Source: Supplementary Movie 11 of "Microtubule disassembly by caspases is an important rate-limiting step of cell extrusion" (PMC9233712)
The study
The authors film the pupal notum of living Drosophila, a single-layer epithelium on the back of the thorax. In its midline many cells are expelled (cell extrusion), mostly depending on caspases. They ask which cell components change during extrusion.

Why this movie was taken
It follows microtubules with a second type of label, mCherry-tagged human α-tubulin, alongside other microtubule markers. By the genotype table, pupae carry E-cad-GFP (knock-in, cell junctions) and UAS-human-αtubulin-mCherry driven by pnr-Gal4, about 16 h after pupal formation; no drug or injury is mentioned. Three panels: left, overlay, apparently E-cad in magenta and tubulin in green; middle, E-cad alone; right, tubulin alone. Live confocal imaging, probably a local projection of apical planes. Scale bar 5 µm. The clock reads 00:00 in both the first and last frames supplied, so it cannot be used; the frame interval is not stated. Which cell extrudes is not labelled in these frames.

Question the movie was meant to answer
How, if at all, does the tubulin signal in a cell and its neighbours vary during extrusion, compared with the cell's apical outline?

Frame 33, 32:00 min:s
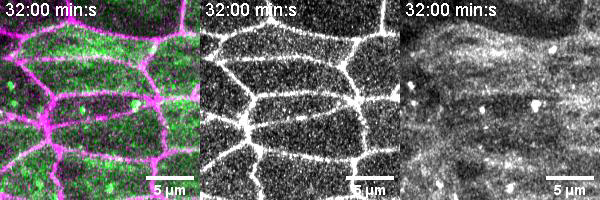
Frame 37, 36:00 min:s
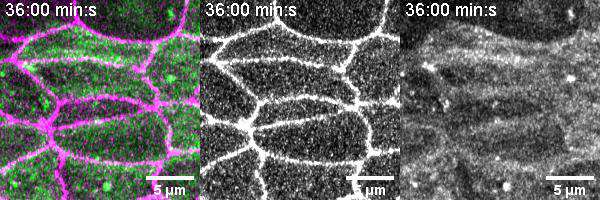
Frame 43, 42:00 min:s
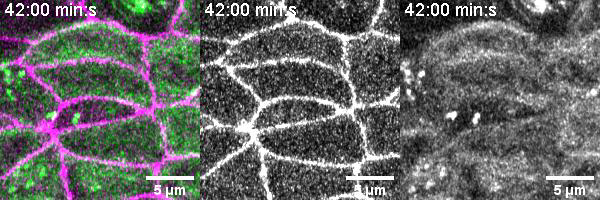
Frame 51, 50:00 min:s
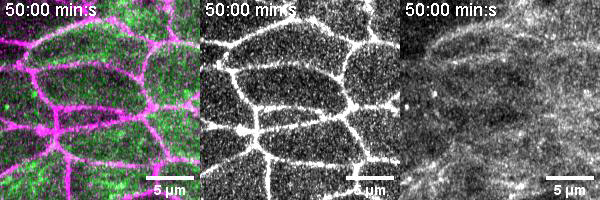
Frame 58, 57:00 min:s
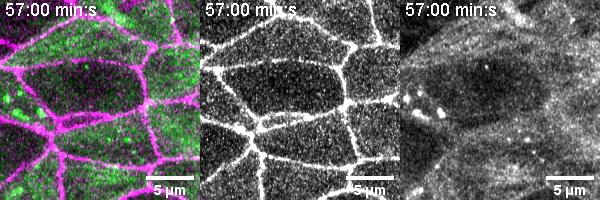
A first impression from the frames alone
Apical tubulin falls in the extruding cell as closure begins, before the late fast constriction. Frames: between puncta, the cell is moderately dim and stable for about 35 min. It then darkens further by about 36:00-42:00, while its outline is only starting to shorten, and again around 51:00-52:00, before the fastest area loss. Its cytoplasmic E-cadherin haze does not fall with tubulin, unlike the nuclear void in the flanking cell. Knowledge: shrinking alone should concentrate or preserve cytoplasmic label, and blur from brighter neighbours should raise signal in a thin cell. Inference: apical microtubules are lost rather than squeezed out, and the loss could be an early permissive step. It was already dim at the start, so depletion may have begun before the movie. One cell cannot fix the order or the cause.

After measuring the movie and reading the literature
Microtubules thin out as a cell leaves
In this fly skin movie one cell being expelled loses its microtubule label at about the time its outline starts to shrink, before the fast final closure, which is what the paper itself reports and quantifies in many cells.

What this movie cannot test comes first: it is one cell in a thin apical projection, so neither cause nor movement of label to deeper planes can be decided from it.

The question is whether the apical microtubule mesh of a departing cell goes before, with, or after its apical outline. The first reader saw the tubulin label darken at about 36-42 min and again at 51-52 min, ahead of the fast closure. The darkening is real. With puncta masked and six other cells as reference, tubulin stayed at 0.67 of controls for 35 min, then averaged 0.62, 0.54 and 0.39, while apical area averaged 23.6, then 21.6, 17.4 and 7.9 µm². The cytoplasmic E-cadherin haze did not fall. The upper flanking cell, which dims from 49 min as it swells, loses both signals. I infer that it is rounding for mitosis. Its dimming may deepen the second step; the first comes earlier and is stronger on the opposite side.

The order is weaker. Fitted onset of tubulin loss (33.5 min, range 29.5-36.5) overlaps that of perimeter loss (35.5, 34-37), and cross-correlation has no clear peak.

The fall before fast closure appears in 3 of 3 extruding cells measured, one per movie, with three markers. A clear lead over the outline appears in 1 of 3 (Movie 9, with a fit at its search limit); in Movie 10 the order changes with the fitted window. The second darkening is not seen in the other two, where the label rises slightly at the end. Some non-extruding cells were also dim or lost label: the left neighbour here, one constantly dim cell in Movie 9, one in Movie 10. Dimness alone therefore does not mark a cell for extrusion. By eye only, darkening is absent in a caspase-blocked cell and not obvious after laser-induced shrinking.

The source paper reports this as its central result. It shows this same cell in Supplementary Figure 3h, representative of 15, plots label against perimeter in 24 cells with no significant lag, shows loss through depth, and describes tests of cause by caspase inhibition, colcemid and severing. The permissive step is the authors' own idea, and reviewers asked about order and fluctuation.

The finding is correct and already published with better statistics. Whether some single cells lose label minutes before their outline moves stays open, and the paper's average does not favour it.

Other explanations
1. Nucleus or focus shift in a 3-plane projection (about 8% as main cause): for, voids appear in neighbours and the authors admit projection-driven fluctuations; against, E-cad haze holds here while it falls in the dimming flank, and the paper's z-profiles fall apically and basally. The needed test, a z-stack of this cell, cannot be run on the movie. 2. Bleaching: control mean falls about 17%, the ratio still falls 42%; rejected. 3. Shrinking causes the loss (about 5%): the paper's laser cut transiently raises tubulin, and label is anti-correlated with perimeter in control cells. 4. Less blur from the upper flank: may contribute at 51-58 min, cannot explain 36-48 min. 5. Ordinary variation: authors report 4-5% in controls against 15-30% in extruding cells, but I saw non-extruding cells vary more: left neighbour here about -30%, a Movie 9 cell constantly at 0.64-0.77, the Movie 10 cell above 0.98 to 0.82. So dimness alone does not mark extrusion; unlikely as the whole cause given 3 of 3 and the paper's averages.

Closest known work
PMC9233712 (opened, the source and the nearest known): same movie, same cell, same claim, with many cells and causal tests; it calls the loss concomitant with onset, not earlier. Left as new: nothing firm; only the E-cad haze control and the upper flank's dimming as a confounder of the late step. Not opened, abstracts only: PMC4064686 and PMC8253823 (salivary placode, microtubules needed for constriction); PMC5948218 (centrosomal proteins cleaved by caspases).

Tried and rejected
The first measurement used the wrong label for the extruding cell (lower flank) and was discarded, except its trace of the left neighbour. The first Movie 10 segmentation merged a neighbour and was redone with manual seeds. Bleaching was tested by ratio to six cells. A lead over the outline was tried by hinge fits at five cut-offs and cross-correlation and not established. A two-step loss was dropped: the upper flank dims at the second step and neither other movie shows it.

